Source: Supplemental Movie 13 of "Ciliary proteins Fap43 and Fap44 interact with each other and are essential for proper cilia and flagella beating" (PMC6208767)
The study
The authors examine the WD-repeat proteins Fap43p and Fap44p, mainly in the ciliate Tetrahymena thermophila, and test what they do in motile cilia. They also examine the green alga Chlamydomonas, using a control strain (cc-4533) and insertional library mutants.

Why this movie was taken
It appears to be one of three movies (13–15) recording flagella behaviour in Chlamydomonas. The genotype is not labelled: it may be wild type, as the first of the set, but fap43 or fap44 cannot be excluded. The frames show a single cell in greyscale with shadowed, DIC-like contrast; there is no fluorescent marker, so grey levels report optical contrast only. The paper describes DIC imaging with a 60× oil objective and a separate dark-field recording at about 400 frames per second with a 20× objective; which settings apply here is not stated. One panel, 101 frames, no clock or scale bar; frame interval and pixel size unknown.

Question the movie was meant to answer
How do the flagella of this cell move, and what does the cell body do meanwhile?

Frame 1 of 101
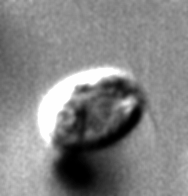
This is a single Chlamydomonas cell, whose two flagella leave the apical pole and normally pull it forward with a breaststroke. Each flagellum has a 9+2 axoneme, in which dynein motors slide neighbouring doublet microtubules and structural links turn that sliding into bends. Outer-arm dyneins mainly supply power and beat frequency, while inner arms shape the bend. Work on Fap43p and Fap44p places them in the tether that holds the motor heads of the two-headed inner arm I1 (dynein f) to the doublet, so losing them would be expected to alter bending and coordination rather than abolish motility. The genotype here is unlabelled, so the beat must be described before it is judged.

The cell is an intact ovoid with a granular interior, probably dominated by the cup-shaped chloroplast and its pyrenoid, though no organelle can be identified securely. At least one flagellum is in view: a thin, curved line leaves the narrower end, which I take as the apical pole, and sweeps back along the flank. That backward curve fits a flagellum late in its power stroke, but one frame cannot separate this from a resting bend. A fainter trace on the opposite side of that pole may be the second flagellum. Whether the body is swimming, rocking or held in place is not yet known.

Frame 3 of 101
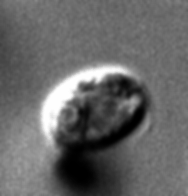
The flagellum is actively bending, so the backward curve seen earlier was not a resting posture. Over two frames it changes from a long arc standing off the flank to a short, tight curve hugging the body just behind the apical pole. This is probably the end of the power stroke passing into recovery, when a new bend forms near the base and the flagellum is drawn in close to the cell, where it meets less drag. Part of it could also have swung out of the focal plane.

The body moves by a few percent of its length toward its apical pole, mostly in the first step and hardly at all in the second, with its internal structures shifting together. With almost no inertia at this scale, such a surge and stall is what one expects when thrust fades as the stroke ends. The possible second flagellum is no longer discernible, so coordination between the two, and any genotype effect, remain open.

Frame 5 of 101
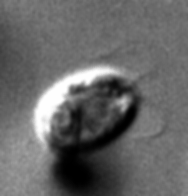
Both flagella are now in the recovery stroke, and the cell slips backward as they unroll forward. The flagellum that hugged the flank opens over two frames into a progressively larger loop ahead of the cell, its outer part still folded back toward the body. This is what a bend travelling from base toward tip would produce, as dynein-driven sliding shifts along the axoneme, and it supports the earlier recovery reading.

A second flagellum is now reasonably clear: a faint line leaves the other side of the apical pole, and a segment that is probably its outer part runs back beside the opposite flank. The similar shapes suggest a breaststroke with the two roughly in phase, though the second is too faint to compare timing closely.

The body retreats about 7% of its length in two similar steps, the reverse of the earlier surge. It also turns by 3–4°, the apical pole swinging toward the opposite flagellum, so the retreat is not purely along the long axis. The cell is therefore not rigidly held; whether it gains ground per beat, and any genotype effect, remain open.

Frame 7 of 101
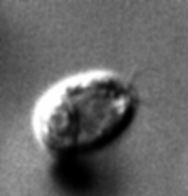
Both flagella appear to finish unrolling and begin turning into the next power stroke. The folded outer part of the more visible flagellum first moves farther from the flank, so the recovery bend is probably nearing the tip. The second flagellum extends forward as a gently wavy line. Then the visible base of each swings away from the cell's long axis, one to each side of the apical pole. That is what a new principal bend would produce, with dynein activity switching to the opposite set of doublets. The outer parts are now too faint to trace, so a full power-stroke shape is not shown. The near-mirror changes strengthen the case for a roughly in-phase breaststroke.

The body slips backward by only another 2–3% of its length, nearly all of it in the first step, and almost stops as the bases splay, with no further turning to speak of. A stalling retreat fits the end of recovery, and forward thrust is not yet visible. Most of one beat has probably passed in these seven frames, but without a frame interval it gives no frequency or genotype.

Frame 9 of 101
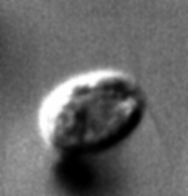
Both flagella are now in the power stroke, and the cell has switched from slipping backward to being pulled forward. In the first step each flagellum extends as a nearly straight line from its side of the apical pole and has swung farther from the body's long axis. In the second, one has swept to roughly a right angle with that axis, its outer part trailing toward the rear in a gentle curve. This confirms the turn into a power stroke inferred earlier. A long, extended flagellum sweeping broadside meets more drag than one folded close to the body, and that asymmetry yields net thrust where inertia is negligible.

The body advances about 5–6% of its length, most of it in the second step, its internal structures moving together. As it advances it turns back by about 2°, the apical pole swinging toward the more visible flagellum, which reverses the turn made during recovery. Thrust therefore builds as the flagella swing broadside, and some of it pivots the cell. The opposite flagellum is almost lost by the end, probably through weak contrast or defocus, so synchrony is supported only for the start of the stroke.

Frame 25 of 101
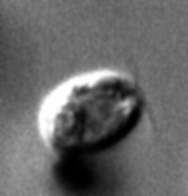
The cell repeats the same breaststroke but gains no ground: at matching phases one or two beats apart, its body lies within about 1–2% of its length of where it was. A full cycle takes about eight frames. The more visible flagellum sweeps back, tightens against the flank, unrolls forward as a growing loop, then swings outward again. The body surges and retreats by roughly 8% of its length, recovery undoing the power-stroke gain. Freely swimming wild-type cells typically advance a sizeable fraction of a body length per beat, so this cell is probably compliantly held or confined. The background shading stays put, which argues against camera tracking.

The opposite flagellum also shows a folded recovery loop, and both bases then splay apart within the same frame. This strengthens the case for in-phase beating, with dyneins switching sides regularly. At 400 frames per second the beat would be near 50 Hz, typical of wild type, but the rate is unknown. A grossly normal beat does not exclude a tether defect that alters waveform subtly.

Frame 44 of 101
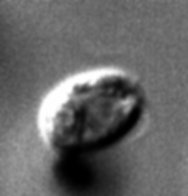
The cell keeps up the same breaststroke a little over two beats later, with no visible change in period, waveform or coordination. One cycle still takes just over eight frames, so dynein activity is switching sides regularly, without a pause or a slipped beat in the cycle examined.

Both flagella can now be followed further into the stroke. They unroll forward together, splay from the apical pole at similar angles, and swing out nearly in mirror image to roughly right angles with the long axis; the more visible one then folds tightly against its flank and starts a new loop. This extends the evidence for synchrony beyond the start of the power stroke.

The body still retreats and surges by 7–8% of its length and returns to the same place, pivoting in plane by about 3° each way. Its internal landmarks keep their arrangement, so there is no obvious roll about the long axis, whereas free-swimming cells roll slowly as they advance. This strengthens the case for restraint. The out-of-focus mass beside the rear flank is not stationary: its edge shifts in step with the body, nearly half as far, and the apical pole turns toward that mass's side with each surge. An off-axis attachment there would explain both, though neighbouring fluid could also drag the mass along.

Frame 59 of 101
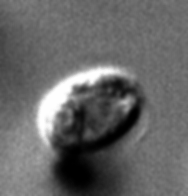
The cell continues its steady in-phase breaststroke just under two beats later, with no visible change in waveform, coordination or resting position. The more visible flagellum again lies tight against its flank, eight frames after last doing so but slightly further into recovery, so this cycle took a little under eight frames: about 7.3 by the body's surges, shorter than the earlier ones. Dynein switching is therefore regular but not clock-like.

This cycle shows coupling through most of the beat. Both flagella carry folded outer segments during recovery, extend forward together, then sweep past a right angle to the long axis almost as mirror images. The body slips back about 6% of its length during unrolling, pauses as the bases splay, and regains most of this during the sweep.

Such regularity argues against gross failure of dynein switching, but does not identify wild type. In one study, Chlamydomonas lacking inner arm I1 bent less (about 102° against 138°), beat more slowly, and kept the two flagella in phase in about 72% of beats rather than 94% [PMC11656769]. Measured bend amplitude, together with coordination over many beats, would therefore be more informative here than rhythm alone.

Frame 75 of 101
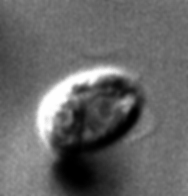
The cell sustains the same in-phase breaststroke for two more beats, and its resting position and waveform do not visibly change. After eight frames the more visible flagellum is back tight against its flank, and after sixteen it has already begun opening into its recovery loop, so these two cycles took about 7.6 frames each. They are steady with one another and a few percent shorter than the cycles early in the recording. Beat-to-beat variation of this kind is known in wild-type *Chlamydomonas* [PMC7616081] and probably reflects noisy or slowly modulated dynein activity, though coarse sampling limits this.

The opposite flagellum now shows as a shallow arc standing off its own flank while its partner loops, so both enter recovery together. The body surges about 9% of its length over three to four frames and gives it back over about four, so thrust and retreat take similar time, each fastest in its middle two frames. A turn of about 3° accompanies each surge and is undone with it. Internal landmarks keep their arrangement, again without roll, so restraint remains likely and genotype unresolved.

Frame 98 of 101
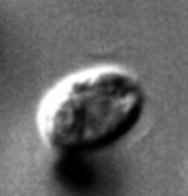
The cell keeps the same in-phase breaststroke nearly three beats later, with no visible change in waveform, resting position or body orientation at matching phase. Frame 98 is slightly earlier in recovery than frame 75: the more visible flagellum makes a tighter loop against its flank, while its partner arcs off the other side. Twenty-three frames for just under three cycles give a period of about 7.8 frames, still slightly shorter than the 8.1 or so of the first five cycles. The cell's beat has therefore probably quickened by a few percent, without any slip.

The final cycle supports coupling through nearly the whole stroke: both flagella unroll forward, splay together, and sweep past a right angle as near-mirror images. The body is almost still while the bases splay, surges about 8% of its length as they sweep, then begins slipping back.

In the cycles examined, dynein switching is steady, with no phase slip or shift to the symmetrical waveform of a calcium-triggered photoshock. This excludes gross paralysis or loss of coordination during the recording, not a subtle Fap43p or Fap44p defect; genotype remains unresolved without calibrated bend and frequency measurements against a control.

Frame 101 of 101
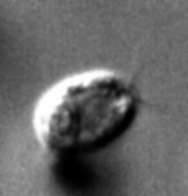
Both flagella complete one more recovery stroke and are poised to begin the next power stroke as the recording ends. Their folded outer segments move outward and forward over the first two steps, on opposite flanks, as expected if one bend travels from base toward tip in each axoneme. In the last step both bases splay from the apical pole, probably as dynein activity switches sides and new principal bends start. The opposite flagellum is traced unusually well here, and its switch falls within the same frame as its partner's, so any lag is below the frame interval.

The body slips back about 5% of its length, nearly all during unrolling, then hardly moves as the bases splay. Retreat thus stalls before forward thrust is visible.

The cell shows a regular, in-phase breaststroke that rocks a probably restrained body without net progress in the cycles examined. That resembles wild type, but cannot exclude a subtle fap43 or fap44 waveform defect.

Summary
This *Chlamydomonas* cell beats its two flagella in a regular breaststroke, bending each 9+2 axoneme by dynein-driven doublet sliding. In frames 1–3 the better-seen flagellum finishes its backward sweep and tightens against its flank. By frame 5 both flagella are in recovery, unrolling forward with folded outer segments while the body slips back. Their bases splay from the apical pole at frame 7, and both then extend and sweep, pulling the body forward by frame 9. The power stroke moves long flagella broadside against high drag, whereas recovery keeps them folded and close to the cell.

The body surges 13 times across frames 1–101, about 7.9 frames per cycle, without a pause. Each surge of about 6–9% of body length is given back, so the cell gains no obvious ground and is probably compliantly restrained. The body also pivots in plane by about 2–4° per beat: the apical pole turns toward the better-seen flagellum in each surge and back in each retreat. Matching phases at frames 25, 44, 59, 75 and 98 keep a similar waveform, and frame 101 ends poised for another power stroke.

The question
The movie answers the movement question clearly in outline, but only partly in detail. The flagella perform an in-phase, near-mirror-image breaststroke: in all twelve power strokes from frame 8 to frame 96 both flagella swing out together, within about a frame. Frames 3–9 show the stages of one beat, frame 75 shows recovery on both flanks, and frames 7 and 101 show the paired splay. The body surges and pivots during the power stroke and reverses both during recovery. It shows no obvious roll about its long axis and no lasting displacement.

The tips and the opposite flagellum are often too faint to trace, and absolute beat frequency needs a frame interval. The movie does not identify the genotype. In one study, cells lacking inner arm I1 kept their flagella in phase in about 72% of beats, against 94% in wild type [PMC11656769]. The unbroken pairing here leans away from so strong a defect, but twelve successive beats of one cell cannot exclude a fap43 or fap44 bend defect.

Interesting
1. The body returns to nearly the same place after every beat, yet swings sideways as it does so. The out-of-focus mass beside its rear flank moves in step, nearly half as far, and the apical pole turns toward that side with each surge. An elastic, off-axis attachment to this mass, or to the glass near it, could store and return the displacement. Restraint is likely; its source is a guess, since unequal thrust from the two flagella or fluid dragging the mass could also contribute. Releasing the cell, or holding it with a pipette of known stiffness, would test this.

2. Beats vary slightly: surges are about 7.3–8.2 frames apart and unequal in size, and the later cycles average about 5% shorter than the earlier ones. Surge size does not follow cycle length. This could reflect noisy or slowly modulated dynein switching, as reported for wild-type cells [PMC7616081], but sampling only eight frames per beat could produce part of it. Confidence is low. Faster imaging of many beats in control and I1-deficient cells would separate the two.

3. The flagella switch strokes together on a body that rocks with every beat. Coupling could come from the fibres joining the basal bodies, from the fluid, or from rocking of the body itself, all proposed in other work [PMC3973360]. The rocking seen here means the last cannot be dismissed, although it may be a consequence of restraint rather than a cause of synchrony. Synchrony is well supported, its mechanism unknown. Phase tracking in rigidly held cells with and without those fibres would test it.

